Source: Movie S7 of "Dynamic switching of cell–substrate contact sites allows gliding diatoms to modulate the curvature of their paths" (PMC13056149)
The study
The authors track single cells of Craspedostauros australis, a pennate diatom with a rigid silica wall that glides on surfaces by secreting adhesive strands through slits called raphes (two raphe branches per valve, separated by a central nodule). They ask how path shape relates to raphe geometry and to contact with the substrate.

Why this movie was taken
It is one of several examples of a single untreated cell gliding in seawater medium on a coated, hydrophobic glass coverslip. It is label-free interference reflection microscopy (IRM; 60×, 561 nm light), seen from below. The signal depends on the distance between cell wall and glass; a black-and-white striped signal is read as contact. Circles mark contact sites detected by tracking software; coloured lines are their tracks, with colours differing only to tell tracks apart. Single panel. Scale bar 20 µm. The printed clock runs from 0 to 316 s over 218 frames (about 1.5 s per frame); the caption says 0.25 fps, which does not match.

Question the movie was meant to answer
Where does the cell touch the substrate while gliding, and how does this relate to the shape of its path?

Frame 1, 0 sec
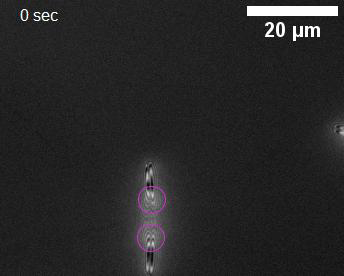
The system is a single *Craspedostauros australis* cell, a motile diatom sealed in a rigid silica wall that can neither crawl by changing shape nor bend to steer. It moves by secreting adhesive strands through the raphe. In the standard model, supported by work on this and other raphid diatoms, myosins running on actin bundles beneath the slit pull the strands rearward; where strands hold the glass, the cell slides forward. Each valve has two raphe branches separated by the central nodule, so the branch that touches, and its curvature, could set the path. The experiment maps those contacts as the cell glides.

At the start, both halves of the cell lie close to the glass: each shows strong paired stripes, over a cell roughly 24 µm long. Between them the stripes give way to finer nested fringes and a dim, unstriped middle, so the wall probably arches away from the substrate around the central nodule. That leaves two separate contact zones, presumably one per raphe branch, each detected by the software near its inner end. IRM reports closeness, so it cannot show which zone is pulling. With no track yet, direction and speed are unknown. Another cell just enters the field's edge.

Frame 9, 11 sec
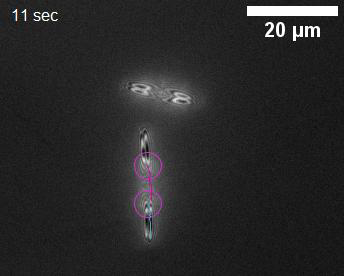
The tracked cell glides tip-first along its long axis, advancing about 7 µm in uneven steps: about 3 µm within the first second or two, near-stalling around 4 to 7 s, then another short burst. Both halves stay striped throughout, so neither the slowing nor the bursts needs a visible change in contact. More likely the traction changes, through how many strands are pulled rearward, how firmly they hold, or strands dragging against each other; IRM cannot separate these.

The cell also swings by 2 to 3°, its leading end veering more than its trailing end. Because the wall is rigid, this must be a whole-body pivot, perhaps guided by the leading raphe branch, but it is too small to reveal a path curvature.

The second, untracked cell crosses ahead without visibly touching it. It is faster but also uneven, moving at roughly 3 to 5 µm/s. Its two zones show looped fringes, suggesting a different wall orientation or spacing. Since both cells advance in fits and starts on the same glass, uneven traction is probably a shared feature of gliding, as in other raphid diatoms whose gliding is described as jerky [PMC11962607]; only the near-stall is peculiar to the tracked cell.

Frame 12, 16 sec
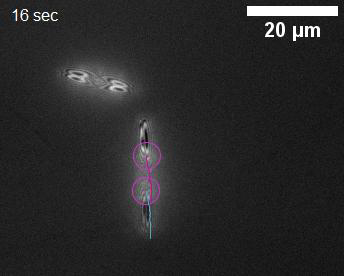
The tracked cell keeps gliding, but its trailing half is starting to lose close contact with the glass. Its leading half stays sharply striped throughout. The trailing stripes persist until about 14 s, then fade by 16 s, most clearly toward the tip, so the rigid cell is probably tilting or rolling slightly.

The cell still advances about 2 µm and does not slow as contact fades; its last step is its fastest here, about 0.7 µm/s. The leading contact may therefore carry much of the traction. The tracked rear site jumps sideways and forward in that last step, but the rear half itself shifts sideways by only a few tenths of a micrometre, no more than the front. The jump therefore mostly reflects the changing fringes of a lifting wall, and the cell has not yet begun to pivot.

The second cell keeps crossing unevenly: it dips to about 2 µm/s, then exceeds 4 with its fringes unchanged. Its speed, like the tracked cell's, can change without a visible change in contact.

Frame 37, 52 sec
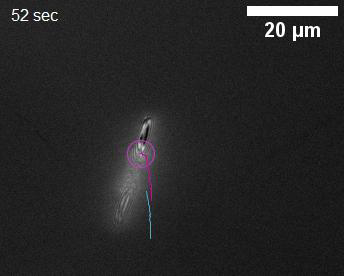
With its trailing half released, the diatom stops gliding and later pivots around its leading contact. Gliding halts abruptly: by 17 s the software no longer detects the rear contact, and the front tip has stopped within that same step, after moving about 1 µm in the one before. A weak dark stripe at the rear then fades over the next 20 s or so into dim, fine fringes and haze, so the rigid rear half probably lifts progressively. The cell stays nearly still until about 27 s, when rotation begins and speeds up, reaching roughly 15° by 52 s.

The rear sweeps about 6 µm sideways while the front tip shifts about 1 µm the opposite way, placing the pivot within the still-striped front half. Because release precedes this swing by about 10 s, it probably freed the rigid cell to turn. The torque may come from strands pulling obliquely or against each other along one curved raphe branch; water moving past the loose rear is another possibility, since still water would only resist the turn.

The stall weakens my suggestion that the leading contact carried much of the traction: it persists, yet the cell barely advances. Either the rear strands had been driving the glide, or whatever released them also stopped the pull in front. The front contact now acts mainly as an anchor.

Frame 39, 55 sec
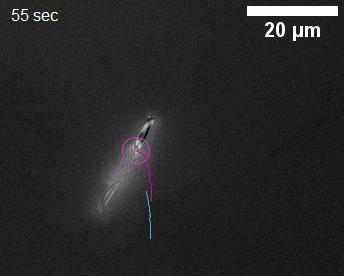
The diatom's pivot is accelerating: it turns about 13° in 3 s, nearly as much as in the preceding 25 s, with most of the turn after 54 s. The rear sweeps about 5 µm while the front tip moves less than 1 µm, putting the hinge roughly 3 µm behind the tip, inside the zone that keeps its strong stripes. The detected contact's sideways track is therefore mostly this swing, not gliding.

At this scale a cell has almost no inertia, so faster turning means torque has risen or resistance has dropped. Perhaps more strands are pulling along the leading raphe branch, or tethers that slowed the turn are giving way; IRM shows neither.

The rear's fine fringes simplify by 55 s, suggesting a change in tilt or height, but it has not regained strong contact stripes.

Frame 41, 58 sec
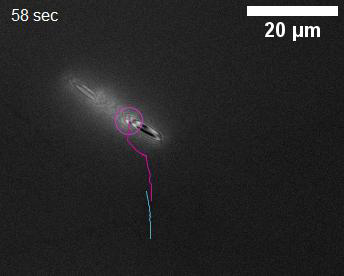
The diatom's pivot has become a fast spin around its leading contact. It turns about 95° in 3 s, roughly 40° and then 55° in the two halves of this interval, always in the same direction. The hinge stays about 3.5 µm behind the front tip, inside the strongly striped zone, so a small adhesion under one raphe branch probably holds the cell while the rest rotates. The rear remains dimly fringed, without contact stripes, and sweeps roughly 35 µm around this point.

The rear tip exceeds 10 µm/s, but this needs no unusually fast motors: strands working 2 to 3 µm from the hinge would have to move at only 1 to 2 µm/s, within the gliding speeds seen here. Oblique or opposed pulling, or loss of a restraining tether, could supply the change. So could a current, which would push hardest on the loose rear when the cell lies broadside to it; nothing in the frames reports flow. The curved contact track records rotation, so the cell is reorienting without gliding.

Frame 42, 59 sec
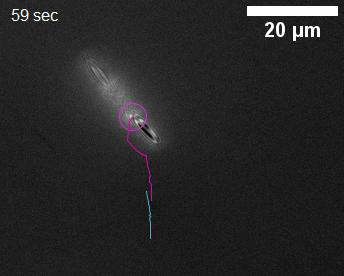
The diatom is still spinning around its leading contact, but the spin has slowed sharply: it turns about 16° in this roughly 1.5 s step, against about 55° in the one before. The rear still sweeps about 6 µm, while the front tip moves about 1 µm. The hinge therefore stays about 3.5 µm behind the tip, in the strongly striped zone, and the cell has barely glided. Having turned about 140°, it now points largely back toward where it came from.

Because the cell has almost no inertia, torque must have fallen or resistance risen. Strands may have finished their pull, or the adhesion may be resisting further twist. A steady current would also give this pattern, swinging a tethered cell faster while broadside and slower as it aligned downstream. The rear fringes become finer without strong contact stripes, so renewed rear attachment is not evident.

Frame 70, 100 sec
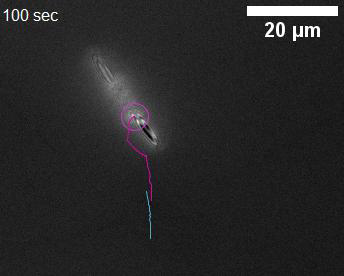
The diatom's spin has ended, leaving it parked on its single leading contact. It turns only about 5° more, in the same direction and mostly by 67 s, for a total near 145°. It then holds this heading to within a degree or two until 100 s, with no measurable gliding. The front half keeps its strong stripes, while the rear stays dimly fringed, probably still raised and without firm contact.

The front contact alone has now supported both fast spinning and standing still, with its stripes unchanged, but no measurable glide since the rear let go. Closeness to the glass therefore does not say what the strands are doing. Underneath, motors may be idle, strands may be pulling against each other in balance, or the adhesion may be too firm to slide along; IRM cannot separate these.

The steady heading suggests that the contact now resists twisting, rather than acting as a free hinge. A steady current could also hold a loosely hinged cell pointing downstream, so the pause does not settle what drove the spin.

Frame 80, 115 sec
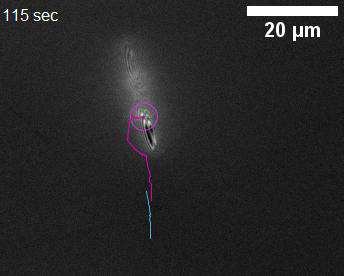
The diatom resumes turning in the same direction as before, ending its pause on the single leading contact. The rear's fine fringes change by 108 s, before any clear turn, suggesting that the raised half first shifts slightly in tilt or height. The cell then turns a few degrees by 112 s and about 15° more by 115 s, for roughly 20° in all. The rear sweeps about 8 µm while the front tip moves about 1 µm, so the hinge remains near 3 µm behind the tip, under the strong stripes. The cell barely glides, and the rear makes no firm contact.

Hold, creep, then rapid turn repeats the earlier sequence. Motors may build tension in strands along the leading raphe branch until some adhesions yield, a kind of stick-slip, though IRM shows neither force nor strands. Resuming in the same direction weakens the steady-current explanation, because a cell already aligned downstream should stay put; a changing current remains possible.

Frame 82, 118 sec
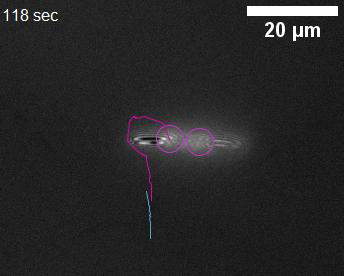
The diatom is spinning fast around its leading contact again, with its rear half still raised. The cell rotates about 60° by 116 s and nearly 50° more by 118 s, in the same direction as before, so it has now turned about three-quarters of a circle. The hinge stays near 3 µm behind the front tip, under strong stripes, perhaps slipping forward about 1 µm.

The rear's curved fringes straighten by 116 s and become a clearer pair by 118 s, when the software briefly marks a second site. That site lies in the haze toward the cell's middle, and the rear fringes are no stronger or darker than during the long hold, so this is probably a small change in tilt or height rather than a new contact. If the second raphe branch did come down, strands there might brake the spin or restore gliding, but nothing here shows that it has.

Turning more than 120° past the earlier parked heading further weakens the steady-current explanation and favours raphe-driven torque, though a changing current remains possible.

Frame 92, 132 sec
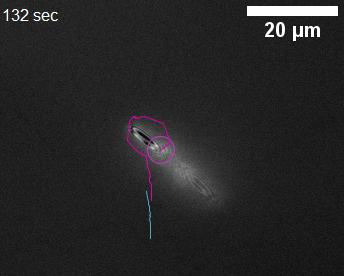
The diatom's spin slows to a creep on its front contact and then begins to quicken again. The turn drops from tens of degrees per step to about 12° by 121 s, then only about 8° over the next 8 s. By 119 s the software has already dropped the second site, and the rear's fringe pair weakens into finer fringes and haze, so the rigid rear half probably tilts up a little further.

The creep continues with the rear raised, so rear strands are not needed to brake the spin. The sustained resistance more likely lies in the front contact, which stays strongly striped.

The cell then turns about 16° more between 129 and 132 s, in the same direction and around a hinge still near 3.5 µm behind the tip. This third slow-then-fast episode supports stick-slip under one raphe branch. With about 310° turned in total, a steady current is very unlikely.

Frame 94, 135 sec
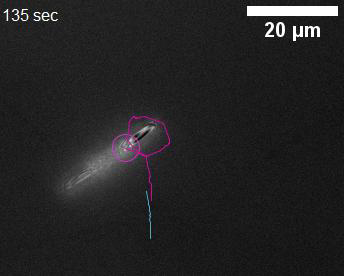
The diatom breaks into a third fast spin around its front contact and completes its first full revolution. It turns about 40° by 134 s and another 65° or so by 135 s, its fastest step yet, always in the same direction, for about 415° in total. The hinge stays roughly 3 µm behind the front tip, under strong stripes, shifting no more than about 1 µm. The contact track therefore nearly closes into a loop: continuous rotation with almost no gliding.

A full turn constrains the adhesion. Strands fixed at both ends would wind up and probably stall the cell or recoil; neither is visible, so strands are more likely being released and replaced, slipping on the glass, or swivelling. Strands pulled along one raphe branch at about 2 µm/s could produce this rate.

The rear fringes fade, then sharpen into straighter lines, suggesting a change in tilt or height mid-spin, but no firm contact forms, so one attached end is enough for the turn.

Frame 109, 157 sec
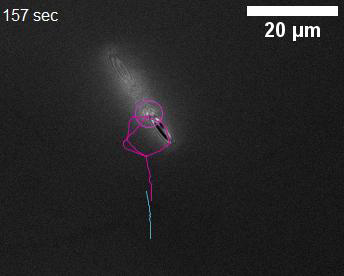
The diatom goes through a fourth hold-and-release cycle on its front contact, and this one includes a short forward slide. The spin brakes to about 17° over the 5 s to 140 s, then almost stops until 146 s. Creep resumes, rising to 2 or 3° per second, and over the same 8 s, to 154 s, the whole cell also advances about 2 µm along its long axis, fastest toward the end. It then whips round nearly 60° by 157 s, in the same direction, about 505° in total.

The slide just before release suggests that strands along the leading raphe branch still pull lengthwise and that the adhesion can slip or be replaced, so this anchor is not a fixed pin. Slipping may have let the stored twist go, or shifted the pull off-axis; the frames show only the order.

The rear's fringes blur during the creep and sharpen after the spin without forming firm contact, so the cell probably rocks slightly while one raphe branch does the work.

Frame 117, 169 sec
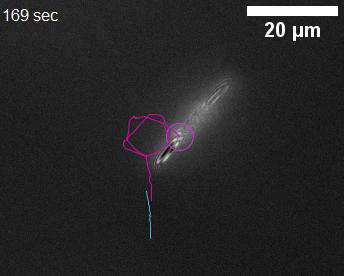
The diatom now glides and turns together, carrying its pivot with it instead of spinning on one spot. It turns about 75° in the same direction, for roughly 580° in total, while the turning centre moves about 5 µm front-first. Most of this advance falls between 159 and 167 s and carries the contact track out of its old ring. Strands under the attached raphe branch are probably being pulled lengthwise and replaced, with an off-axis pull adding the turn.

The rear half tips toward the glass around 162 to 164 s: its stripes darken but remain weaker than the front's, and the software detects no contact there. Turning slows from about 10° to 3° per second, then recovers, reaching about 14° per second by 169 s as the rear fringes weaken and gliding nearly stops. This revives the rear-braking idea I had weakened: passing strands or drag close to the glass could resist the sideways sweep while permitting lengthwise gliding. It remains a correlation, since earlier slow phases occurred with the rear raised.

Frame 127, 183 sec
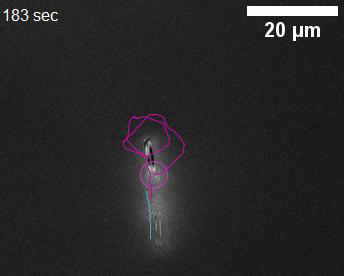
The diatom slides forward on its front contact, then whips round, and so completes nearly two full turns. The turn slows to about 4° per second around 176 to 177 s, as the pivot shifts roughly 2 µm front-first, mostly between 176 and 179 s. The next three steps bring about 40°, 20° and 10° in the same direction, an abrupt release that quickly dies away, while the pivot moves only another 1 µm or so.

This repeats the slide-then-release order seen near 154 s, strengthening the idea that lengthwise slip of the adhesion helps free the turn, perhaps by renewing strands or shifting the pull off-axis. Each slide follows the current heading, so turning bends the travel around and the cell gains little ground.

The rear stays dimly fringed, without a detected contact, even during the slowest turning. Rear braking is therefore unnecessary here, and the resistance more likely lies under the strongly striped front half.

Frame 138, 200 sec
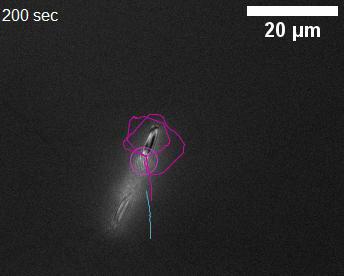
After its whip, the diatom slows to a creep, and forward gliding then gradually takes over. It turns about 10° by 186 s, completing roughly two revolutions, then slows to about 1 to 2° per second, for some 30° in all and in the same direction. The pivot barely shifts until 189 s, then moves about 3 µm front-first, about 2 µm of it after 194 s. Strands under the attached front raphe branch are probably pulling more along the cell's axis, or the adhesion is slipping more easily.

This glide has not yet triggered a whip, although turning quickens slightly by 200 s, so slip alone may not free the turn. The rear fringes simplify into a clearer but still weak streak without a detected contact, suggesting a small change in tilt or height.

The front contact is now back near where its straight path entered the loops, and the cell points within about 30° of its original heading. Single-ended contact has thus produced much rotation but almost no net travel since the spinning began.

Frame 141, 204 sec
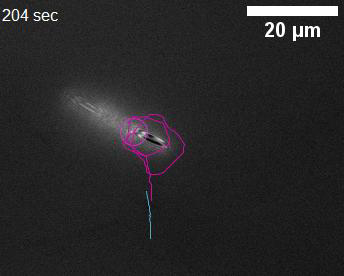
The diatom's slow glide gives way to another fast spin on its front contact, so the whip I said had not yet been triggered does come, only later. It turns about 95° in 4 s, in steps of roughly 40°, 25° and 35°, always in the same direction, bringing the total to nearly two and a third revolutions. The hinge stays about 3 µm behind the front tip, under strong stripes, and shifts by only about 1 µm, so gliding nearly stops as turning takes over.

This is a third slide-then-spin sequence. It fits strands under one raphe branch loading and then slipping or being replaced, but the variable delay argues against a fixed trigger.

The rear fringes blur at 201 s, when the software briefly marks a second site there, then return as faint lines. Without strong stripes, and with the spin continuing, that site is probably not a load-bearing contact; the rear more likely just changes tilt or height.

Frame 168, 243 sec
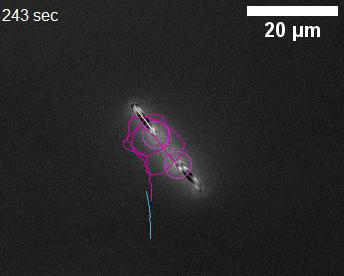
The diatom gets its rear half back on the glass, and spinning gives way to a straight glide. The turn slows first: about 20° by 210 s, then only about 6° more by 224 s in the same direction, for roughly 2.4 revolutions in all. Through this the rear shows only weak looped fringes, so firm rear seating did not stop the spin, although light drag from a lowering rear could have helped.

Reattachment is prepared slowly and completed abruptly. The rear darkens over the few seconds to 227 s while the cell creeps forward at about 0.2 µm/s. By 229 s, one step later, the rear carries strong stripes and a detected contact, and the whole cell has jumped about 2 µm front-first. It then glides at roughly 0.5 µm/s, about 11 µm in all from 224 s, with its heading held within about 4°. Two well-separated footholds probably give the rigid cell a long lever against twisting, leaving the strands' lengthwise pull to move it; IRM cannot show whether the rear pulls or merely steadies.

Gliding stopped in the step when the rear let go and resumes in the step when it seats, so the second contact goes with travel as well as with a straight path. The link is not strict, because the cell also slid on one contact at times. The cell leaves about 140° from its original heading, so the single-ended episode has reoriented it.

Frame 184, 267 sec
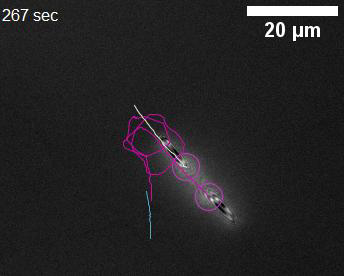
The diatom keeps gliding straight on its two footholds, but it loses speed. It advances about 10 µm front-first in 24 s, at roughly 0.6 µm/s until 251 s, about 0.4 µm/s until 262 s, then under 0.2 µm/s by 267 s. Both halves keep strong stripes and detected contacts, so the slowdown needs no visible loss of contact. Fewer strands may be pulling, some may be dragging against the motion, or the adhesion may be slipping less easily; IRM cannot tell these apart.

The heading changes by only about 2°, if anything against the earlier spin. This extends the case that two separated contacts resist twisting: slow phases on one contact repeatedly ended in a whip, while this one has not. The rear contact follows nearly the path of the front one, but travel runs a few degrees oblique to the long axis, perhaps because curved raphe branches direct the pull slightly off-axis.

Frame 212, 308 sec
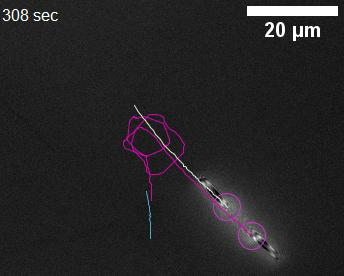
The diatom recovers from its slowdown and keeps gliding on two footholds, advancing about 13 µm front-first in 41 s. It moves at about 0.35 µm/s until 287 s, slows to roughly a third of that until 294 s, then returns to nearly 0.4 µm/s. Both halves stay strongly striped with detected contacts, so the pause and recovery probably reflect changing traction: fewer strands pulling, or some briefly dragging, rather than loss of a foothold. In other work on this species, myosins in the two halves sometimes ran in opposite directions, mostly in slow or fluctuating cells [PMC11420354], so a tug between the two ends is plausible here. A second slow phase passes without a whip, strengthening the idea that paired contacts resist twisting.

The glide is not perfectly straight. The rigid cell turns about 2 to 4° against its earlier spin, and the path bends gently the same way while still running several degrees oblique to the cell axis. The rear contact therefore trails slightly beside the front's track. Curved raphe branches could guide such an arc, or the two contacts could pull slightly out of line; the bend is too small to decide.

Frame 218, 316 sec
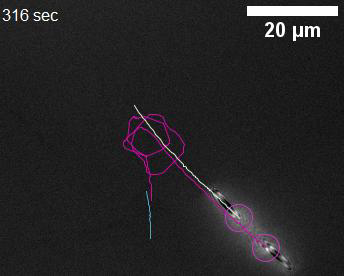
The diatom ends the movie gliding steadily on both footholds, advancing about 4 µm front-first in 8 to 9 s. Its pace, 0.4 to 0.45 µm/s, is little faster than in the seconds before. Both halves keep strong stripes and detected contacts, so its traction has settled after the earlier pauses with no visible change in contact. The heading holds to within about 1°, so the gentle bend I described does not visibly continue. Travel still runs a few degrees oblique to the cell axis, as curved raphe branches might direct it.

Across the movie, paired contacts accompany nearly straight gliding at varying speeds, while a single contact accompanies mainly spinning, broken by holds and short slides. Gliding stopped when the rear let go and returned when it seated, which fits two separated adhesions that resist twist and let lengthwise traction carry the cell forward. It remains a correlation in one cell: the spin had almost stopped before the rear seated firmly, and IRM cannot show strands or forces.

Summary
*C. australis* cannot bend its silica wall, so it moves and turns as one rigid body. In the prevailing, still unproven model, motors beneath the raphe pull secreted strands that hold the glass [PMC11420354]. From 0 to 16 s the cell glided tip-first, unevenly but nearly straight, with both halves close to the glass. Its rear half then lost contact (stripes fading by 16 s, no detected contact from 17 s), and gliding stopped in the same step. From about 27 s the cell pivoted around its front contact. Until about 227 s it turned roughly 2.4 revolutions, always in one direction. Fast spins (near 58, 118, 135, 157, 181 and 204 s) alternated with creep, a long hold (67 to 100 s) and short front-first slides. The turn had almost stopped before the rear reseated abruptly at 229 s, when the cell jumped forward about 2 µm. It then glided nearly straight on both contacts to 316 s, at varying speed and about 140° from its original heading. Rear detachment thus coincided with a large reorientation, whether or not that is its function.

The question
Partly answered. Close contact lies in two zones, one in each half and presumably under one raphe branch each, with the middle probably arched away (0 s, 316 s). Paired contacts accompany nearly straight paths (0 to 16 s, 229 to 316 s). With only the front contact (58, 132, 200 s), the path becomes loops. The loops are mostly rotation: the hinge lies about 3 µm behind the front tip, and the tracked site, further in, swings around it. Contact number also goes with travel: the cell averaged roughly 0.6 µm/s at first and 0.4 at the end on two contacts, against about 0.1 µm/s forward on one. The link is loose, since two contacts permit near-stalls and one permits short slides. Two companion recordings agree on path shape: in one, a cell held by a single contact travelled in wide arcs and went straighter on two; in the other, a cell raised one half and swung to a new heading. Cause remains unproven, and raphe curvature and strand forces are not visible.

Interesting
1. The cell turned the same way in every spin. The attached raphe branch may be curved or offset, giving a built-in handedness. The direction is certain here; the cause is a guess. In the companion recordings as displayed, the arcing cell curved the same way but the swinging cell turned the opposite way, so handedness may depend on the cell, valve or end attached. In both of those the trailing half held the glass, whereas here the leading half did. Compare spin direction across many cells with electron microscopy of the same raphes, noting which end is attached, in a chamber checked for flow.

2. Holds and creep repeatedly gave way to whips, some preceded by short slides. This suggests stick-slip, with strands loading and then yielding. I am confident of the rhythm, moderately of the mechanism. Faster imaging with labelled strands, force measurements and graded actin or myosin inhibition could test it.

3. More than two turns on one contact produced no visible recoil. Strands may be replaced, slip or swivel. I am fairly sure that a permanently fixed, twist-storing attachment is unlikely, but cannot choose among these. Label strands with a fluorescent lectin during spinning and look for deposited trails, turnover or twisted bundles.

